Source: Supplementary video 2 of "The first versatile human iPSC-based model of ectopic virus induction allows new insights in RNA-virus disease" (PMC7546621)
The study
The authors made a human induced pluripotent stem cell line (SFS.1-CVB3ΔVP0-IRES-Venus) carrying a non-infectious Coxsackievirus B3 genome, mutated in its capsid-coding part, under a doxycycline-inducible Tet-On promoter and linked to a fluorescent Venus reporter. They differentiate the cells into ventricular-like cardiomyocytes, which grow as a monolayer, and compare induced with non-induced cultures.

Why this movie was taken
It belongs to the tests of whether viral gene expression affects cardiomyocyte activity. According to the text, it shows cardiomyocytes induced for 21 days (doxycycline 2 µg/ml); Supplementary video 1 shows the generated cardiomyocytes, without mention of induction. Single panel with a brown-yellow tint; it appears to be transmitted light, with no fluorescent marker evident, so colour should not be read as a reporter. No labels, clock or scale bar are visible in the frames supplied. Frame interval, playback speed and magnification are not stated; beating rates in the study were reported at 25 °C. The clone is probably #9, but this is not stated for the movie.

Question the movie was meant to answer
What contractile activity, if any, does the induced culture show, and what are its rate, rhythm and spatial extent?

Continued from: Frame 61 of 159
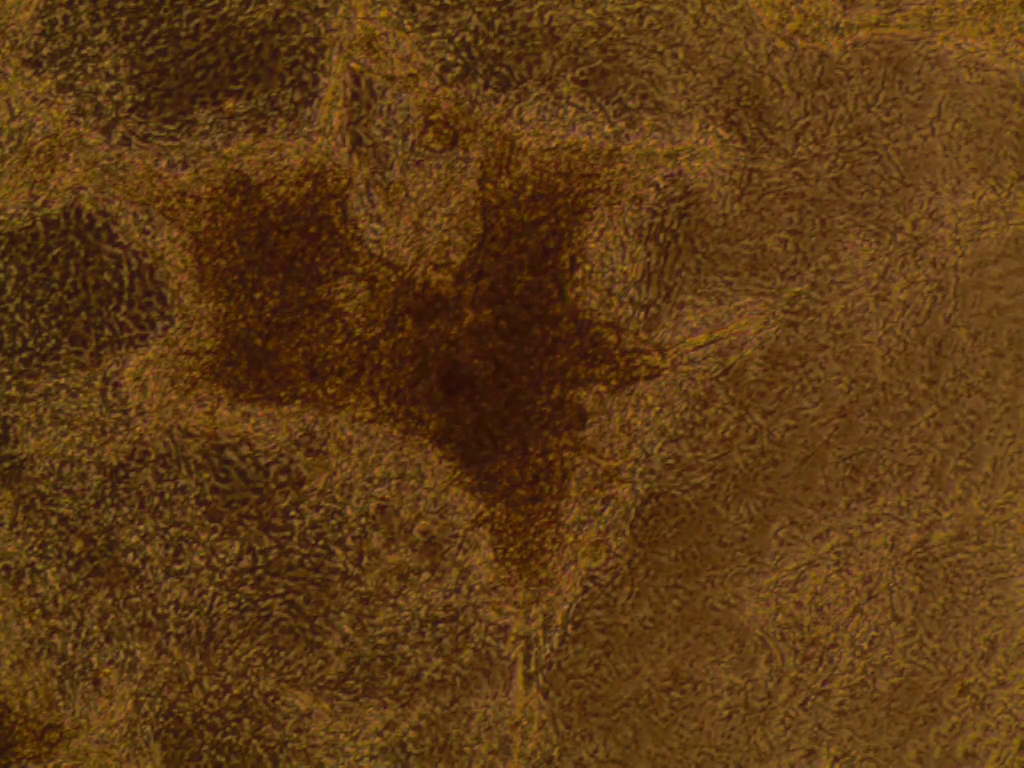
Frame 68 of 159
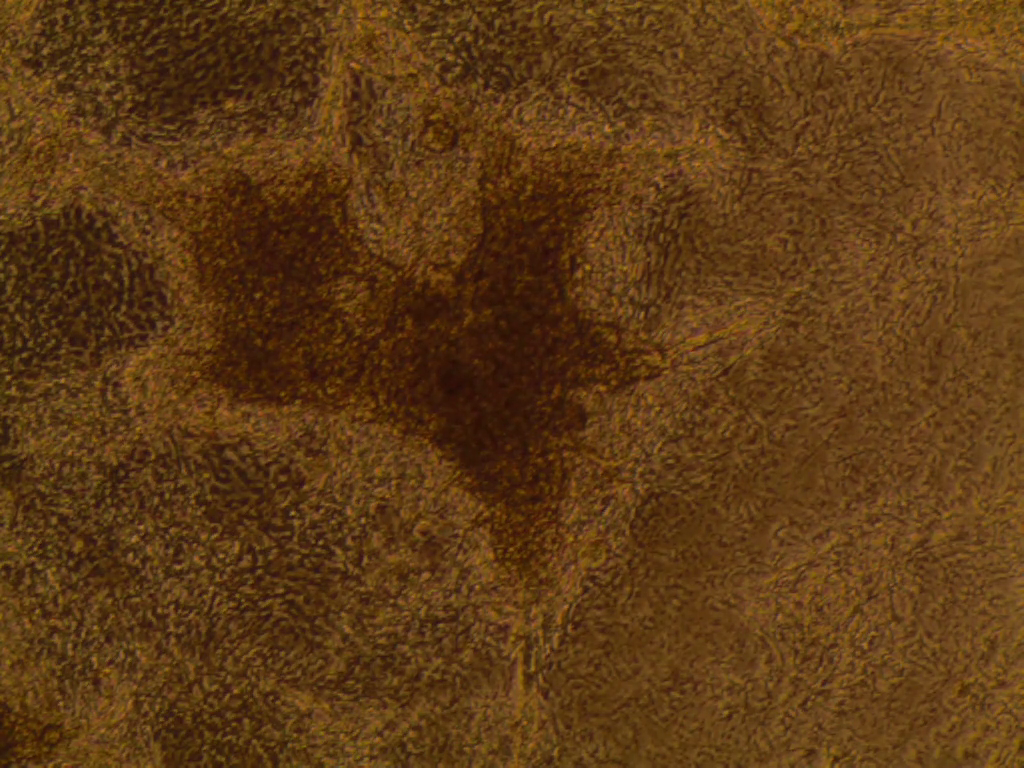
The cardiomyocyte culture stays mechanically quiet over these seven frames. The lower lobe, the side arm and its strand, the upper arm and the dense core all hold their places, and so does the marginal tissue on the lower-lobe side, which moved first in both earlier beats. The aligned bundles in the thin sheet keep their spacing and direction.

The stillness of the leading margin and the mass together argues against a wave of contraction passing through. The thin sheet is less informative, because it stayed still even while the mass was beating; its attachment to the dish, or a lack of working myocytes, could prevent visible movement.

The cells are probably between beats, either because the pacemaker source is silent or because its impulses do not reach this field. Weak calcium transients without visible force could escape notice, and the pause alone does not show that viral proteins have impaired contraction.

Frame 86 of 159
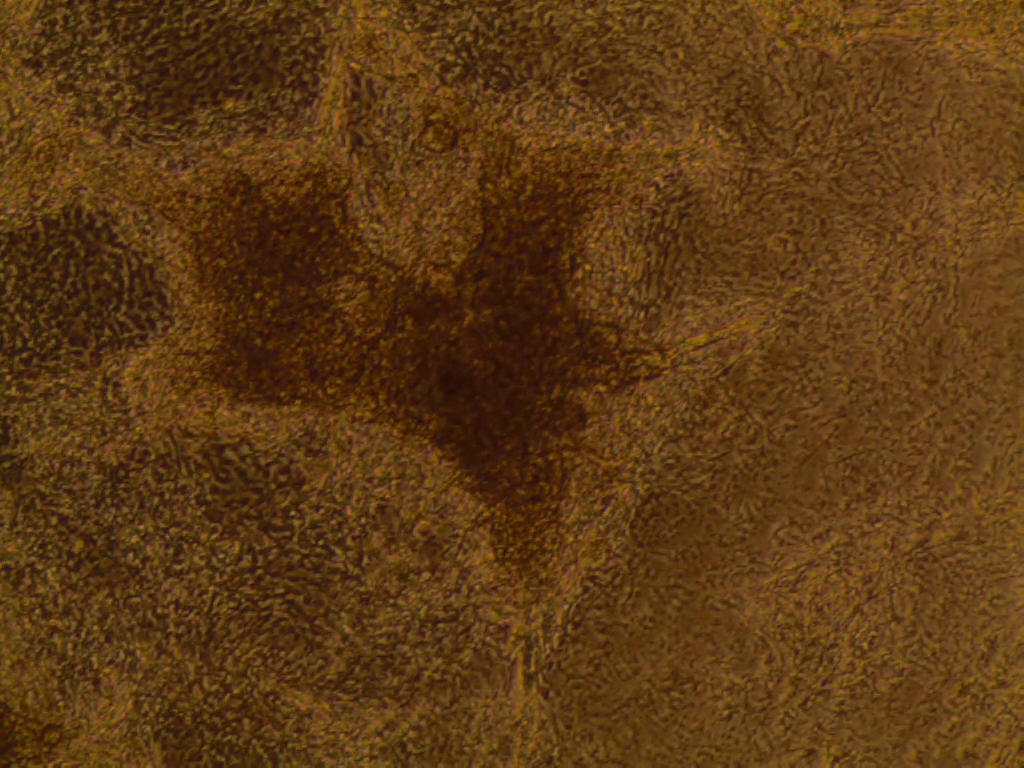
The thick cardiomyocyte mass and its surroundings remain at rest over these eighteen frames. The notch between the two upper arms keeps its width, the dense spot in the core and the flank bulge stay in place, and the anchoring strand neither shortens nor recoils. The marginal tissue that led and followed the earlier beats is quiet as well.

Since the second beat relaxed, the mass has now rested for about sixty frames, more than six times the spacing of the first two beats. Firing is therefore uneven on this scale: a close pair and then a long silence. An unstable pacemaker, intermittent block between the pacemaker and this field, or a triggered second beat in the pair could each produce that pattern.

The mass regained its resting shape and holds it, so the beats left no lasting contracture. Without voltage or calcium signals the reason for the pause stays open, and it does not show an effect of viral proteins.

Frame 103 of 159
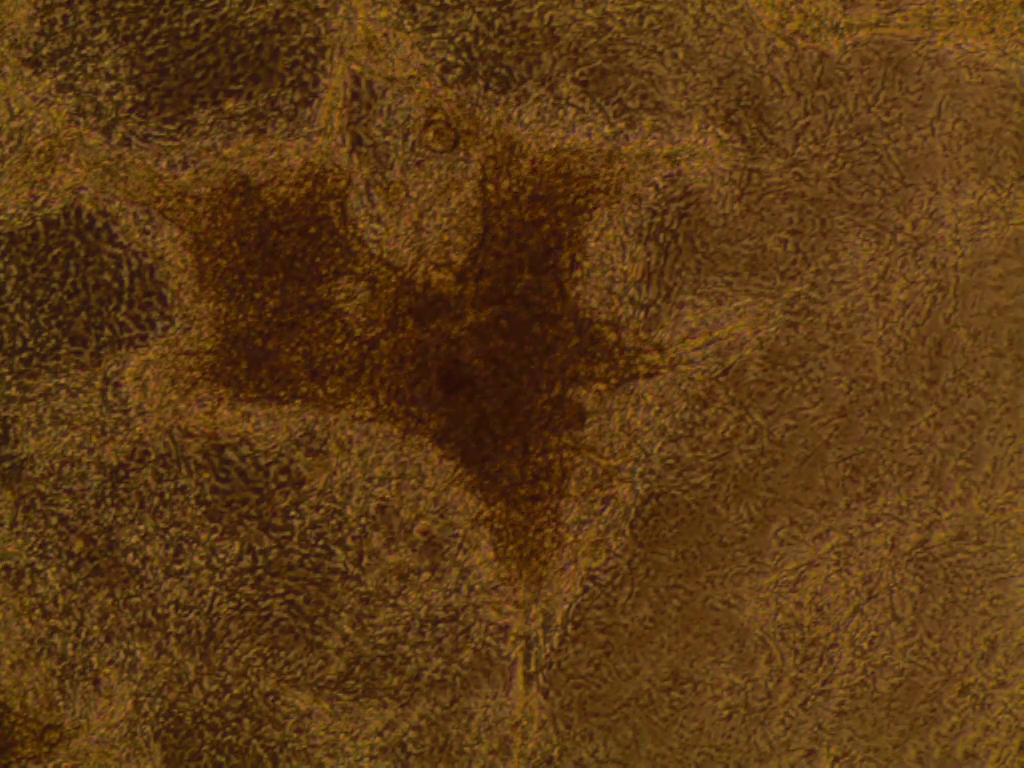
After a long rest the culture beats a third time. Nothing moves up to frame 100; in frame 101 the lower lobe and the marginal tissue on its side stir, in frame 102 the lobe, side arm, strand and left arm are pulled toward the core, and in frame 103 the upper arm and the marginal tissue beyond the left arm reach their peak while the lobe is already relaxing. The core spot and the rounded body above the mass shift with them.

The sequence and the reach closely match the first two beats. Excitation therefore probably enters from the same side each time and spreads through coupled cells along the same route, and calcium release and myosin still deliver the same visible shortening after the pause.

The main contraction comes eighty frames after the second, compared with nine between the first two. What varies is when the tissue is activated, while its response once activated is well preserved. The wide thin sheet again shows no movement.

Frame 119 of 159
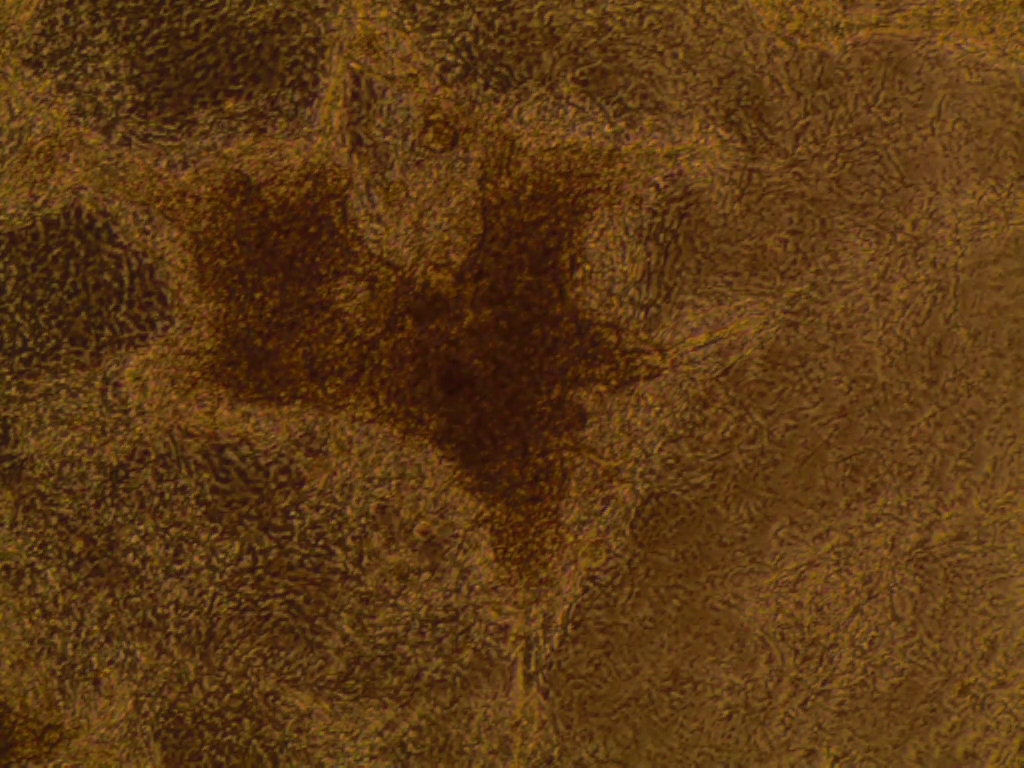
The thick cardiomyocyte mass relaxes completely from its third beat. It holds its shortened shape at frame 104, and by frame 105 the upper arm, lower lobe, side arm and strand have moved out nearly to their resting positions. Tissue at the far margin beyond the upper arm is then pulled outward from frame 105 to 108 and recovers by about frames 109-111. From there to frame 119 the field is at rest.

The marginal twitch has now followed all three beats, each time when the mass has almost relaxed. A repeated delay of this kind points to excitation travelling across the culture and reaching that margin last; passive pulling by the mass would have peaked with the mass.

The recoil needs calcium removal and cross-bridge detachment, so relaxation still works in this tissue. Whether its speed is normal cannot be judged, because the frame interval is unknown and the picture advances in uneven steps. No second beat follows closely here, unlike after the first beat.

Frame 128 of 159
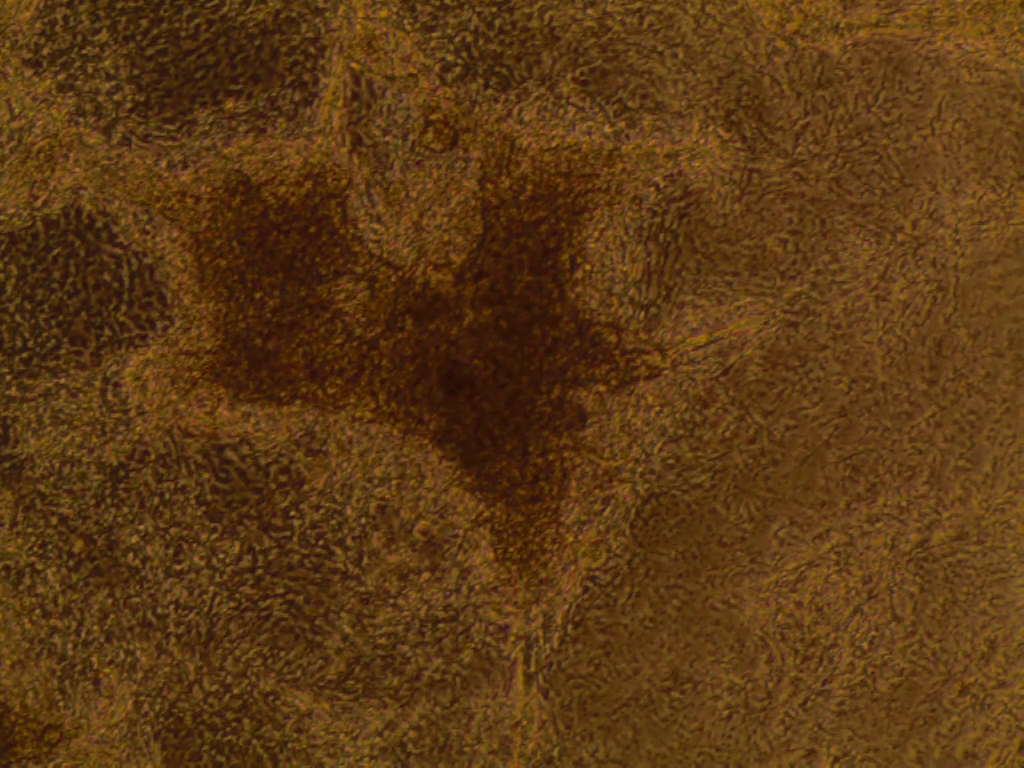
The thick cardiomyocyte mass stays at rest over these nine frames, with neither a new contraction nor further recoil. The lower lobe keeps its margin and taper, the core spot and flank bulge stay in place, and the strands below the lobe neither tighten nor slacken. The marginal tissue on the lower-lobe side, which has led every beat, is also still.

This fits diastole after the third beat, with calcium low and passive tension in the strands holding the shape. The spacing of the earlier beats was so uneven, nine frames and then eighty, that the next one cannot be predicted, and a short quiet stretch does not add to what is known of the rhythm. Nor does the pause reveal any effect of viral proteins.

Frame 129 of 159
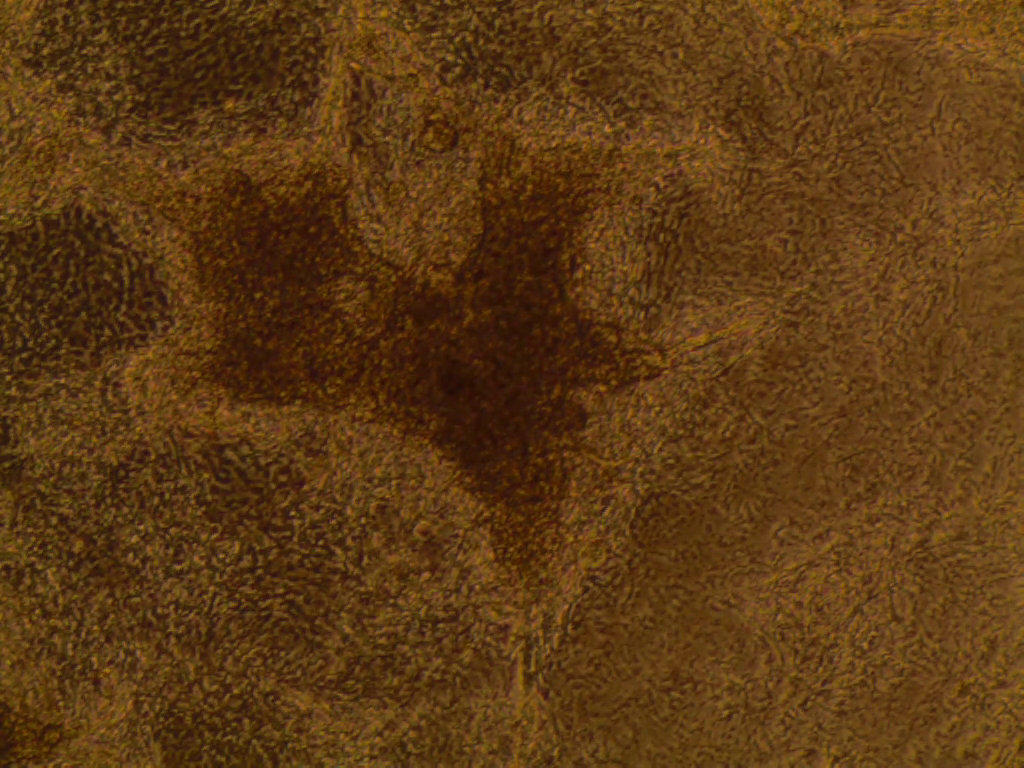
The thick cardiomyocyte mass stays at rest. The notch between its two upper arms keeps its width, and the dense core spot, the lower lobe and the anchoring strand hold their places. Fine texture is redrawn across the mass and sheet, but no arm moves inward, and the marginal tissue on the lower-lobe side, which has led each beat, does not stir.

A single frame can catch the onset of a contraction in this culture, as the abrupt inward steps of the earlier beats showed, so the lack of any shift means no visible shortening has begun. The tissue looks passively held in shape. The frame adds nothing on rhythm and does not show whether viral proteins have altered excitation or force.

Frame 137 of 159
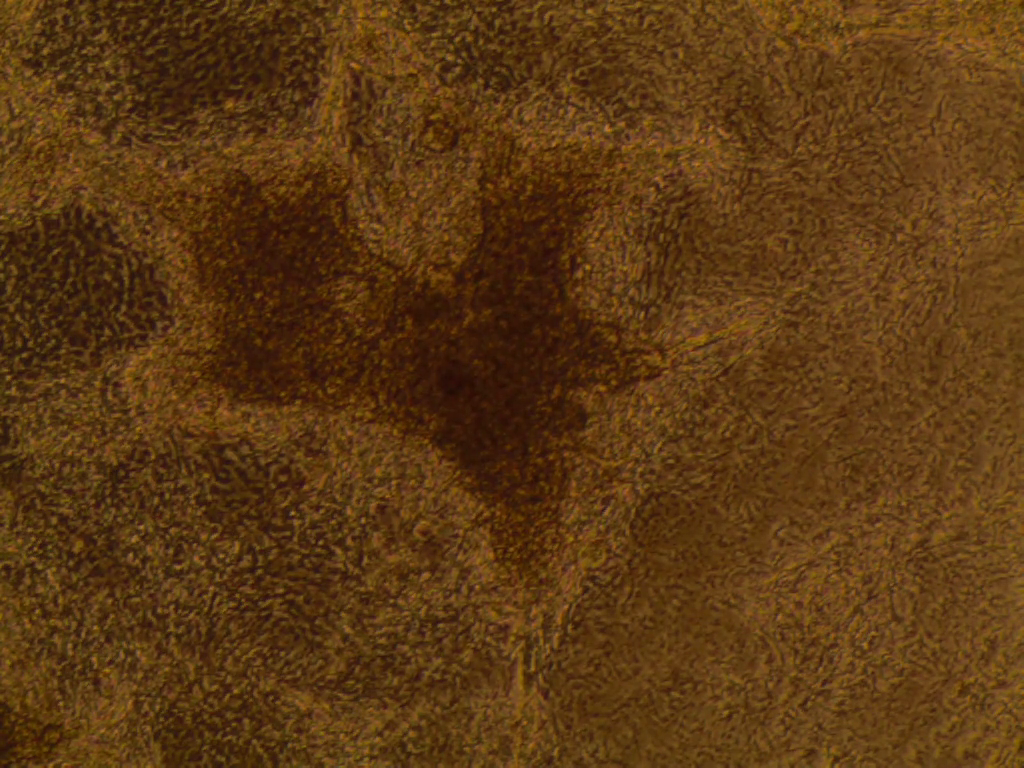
The thick cardiomyocyte mass stays at rest over these eight frames. The notch between the upper arms keeps its width and rounded floor, the core spot, left arm and rounded body above the mass hold their places, and the anchoring strand is neither pulled nor released. The speckle in the left arm and core is redrawn around frame 133 without any movement of the tissue.

In each earlier beat the inward pull of the mass developed within one or two frames of the first stirring at the lower-lobe side, and neither is seen here. The cells were therefore probably not activated, or too weakly to move the tissue. With the third beat over by about frame 111 at the far margin, the culture has since been in one continuous pause. It holds its resting length without creeping shorter, so there is no sign of sustained contracture.

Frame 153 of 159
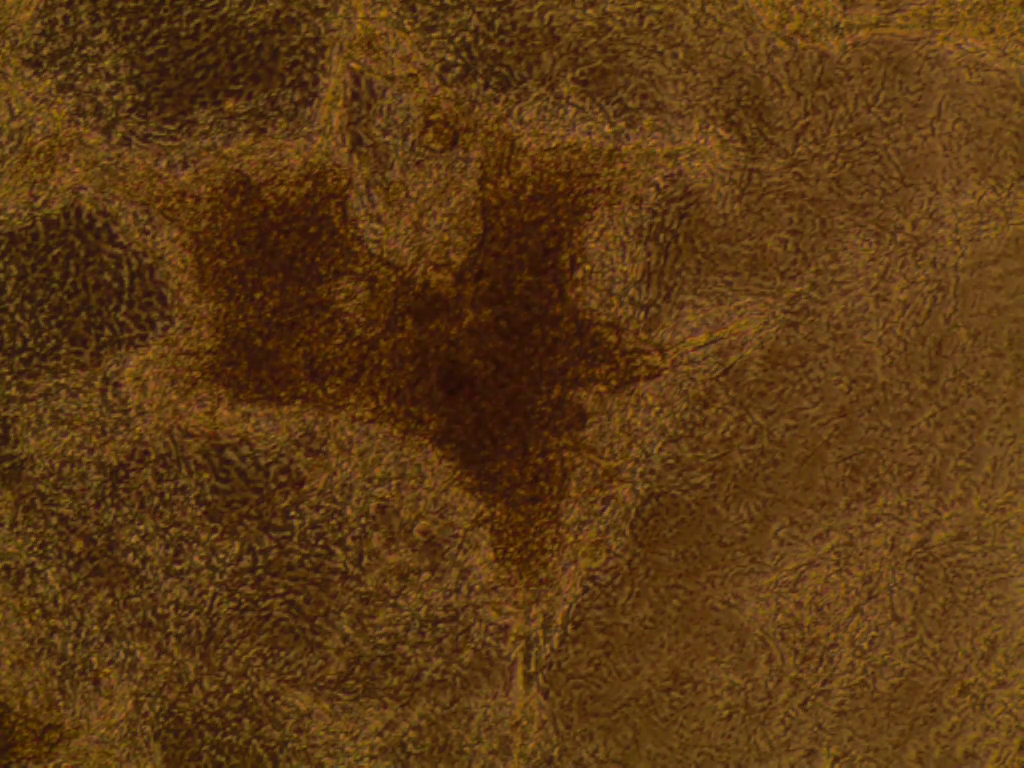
The thick cardiomyocyte mass stays at rest over these sixteen frames. The lower lobe keeps its taper, the flank bulge and core spot hold their places, and the strands below the lobe neither tighten nor recoil. The marginal tissue that led and followed the earlier beats is equally still.

The culture is in a second long pause, now about fifty frames after the start of the third beat. The three beats so far came at uneven spacing, nine and eighty frames apart, so no single rate describes them. Long silences without loss of shape fit a pacemaker source that fires only occasionally, or impulses that fail to reach this field; the still leading margin means that no failed beat is seen at the edge either.

Near 25 °C, iPSC-derived cardiomyocytes are only a few degrees above the temperature at which beating stopped in other work, about 20 °C (PMC10098744). Sparse beating alone therefore cannot be attributed to viral proteins.

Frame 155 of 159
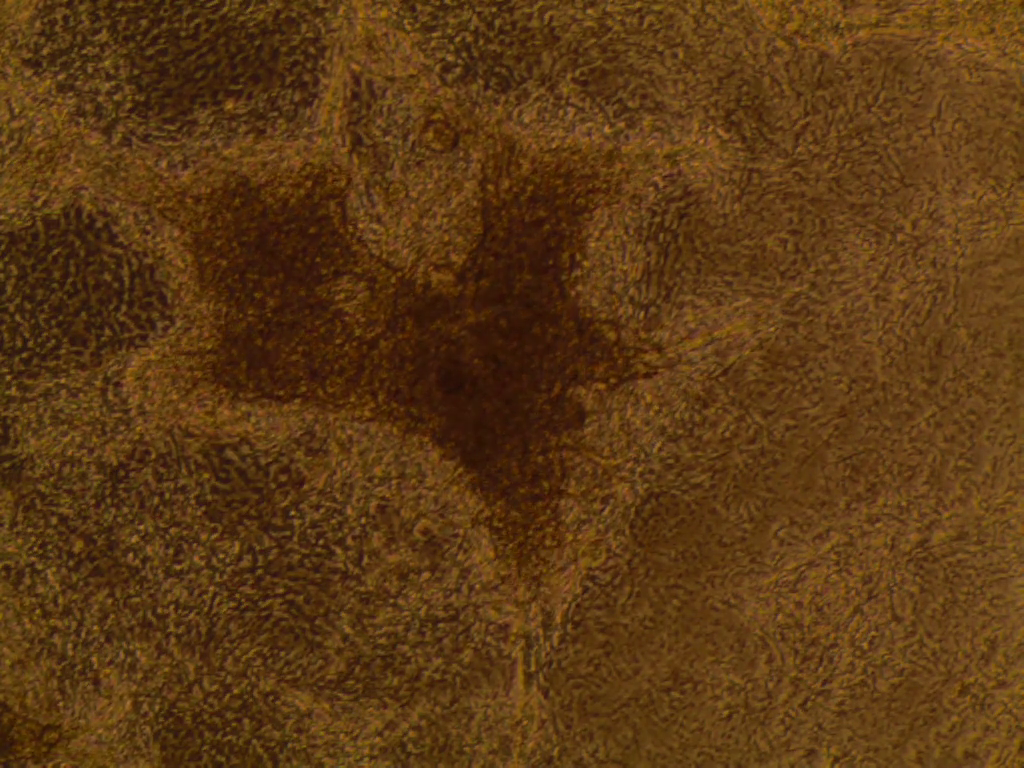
The culture beats a fourth time. At frame 155 the lower lobe, side arm and left arm are pulled toward the core together and the anchoring strand is drawn inward; the upper arm has started to follow, and the marginal tissue on the lower-lobe side moves outward. The core spot and flank bulge shift as well, while the thin sheet away from the mass stays still, so this is not stage drift.

Calcium release and myosin shortening again pull the arms against their tethers. The strand and side arm have already moved slightly further than in the earlier beats at this stage. After a pause, more calcium in the sarcoplasmic reticulum or more recovered release channels could strengthen a beat, although the third followed a longer pause without being stronger.

The main contraction begins fifty-three frames after the third. With earlier gaps of nine and eighty frames, the rhythm is clearly uneven in frames. The lag of the upper arm is the same as before, so the route of activation is probably unchanged.

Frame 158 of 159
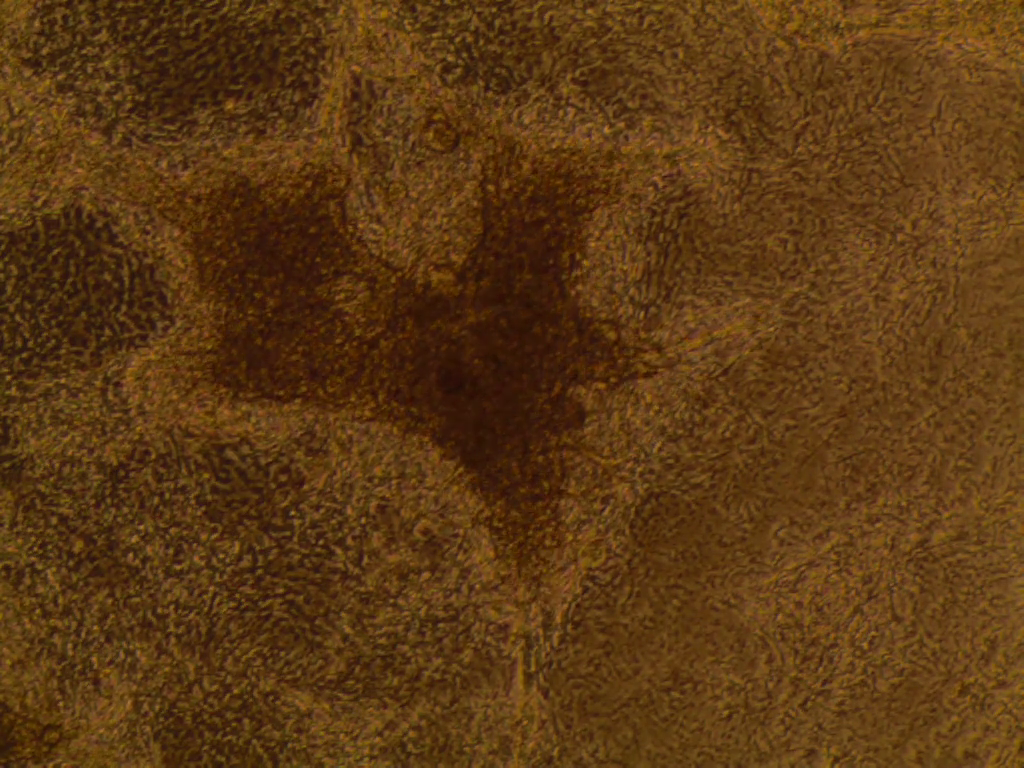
The fourth contraction grows to its peak and becomes the strongest of the movie. By frames 157-158 the upper arm, left arm, side arm and strand have moved further toward the core, the lower lobe stays drawn in, and the marginal tissue beyond the left arm is now pulled outward, as at this stage of the earlier beats. The rounded body above the mass and the core spot are carried along. The ends of the upper arm and lower lobe have approached by a little over 1% of their separation, against about 0.7-0.9% before.

More complete overlap in time between early and late parts may explain some of this: the lobe is still contracted when the upper arm peaks, whereas before it had begun to relax. A larger calcium release or a longer action potential would do that, but so might uneven sampling of a fast event.

The tissue can therefore still produce a full, coordinated contraction after 21 days of induction. The thin sheet remains still.

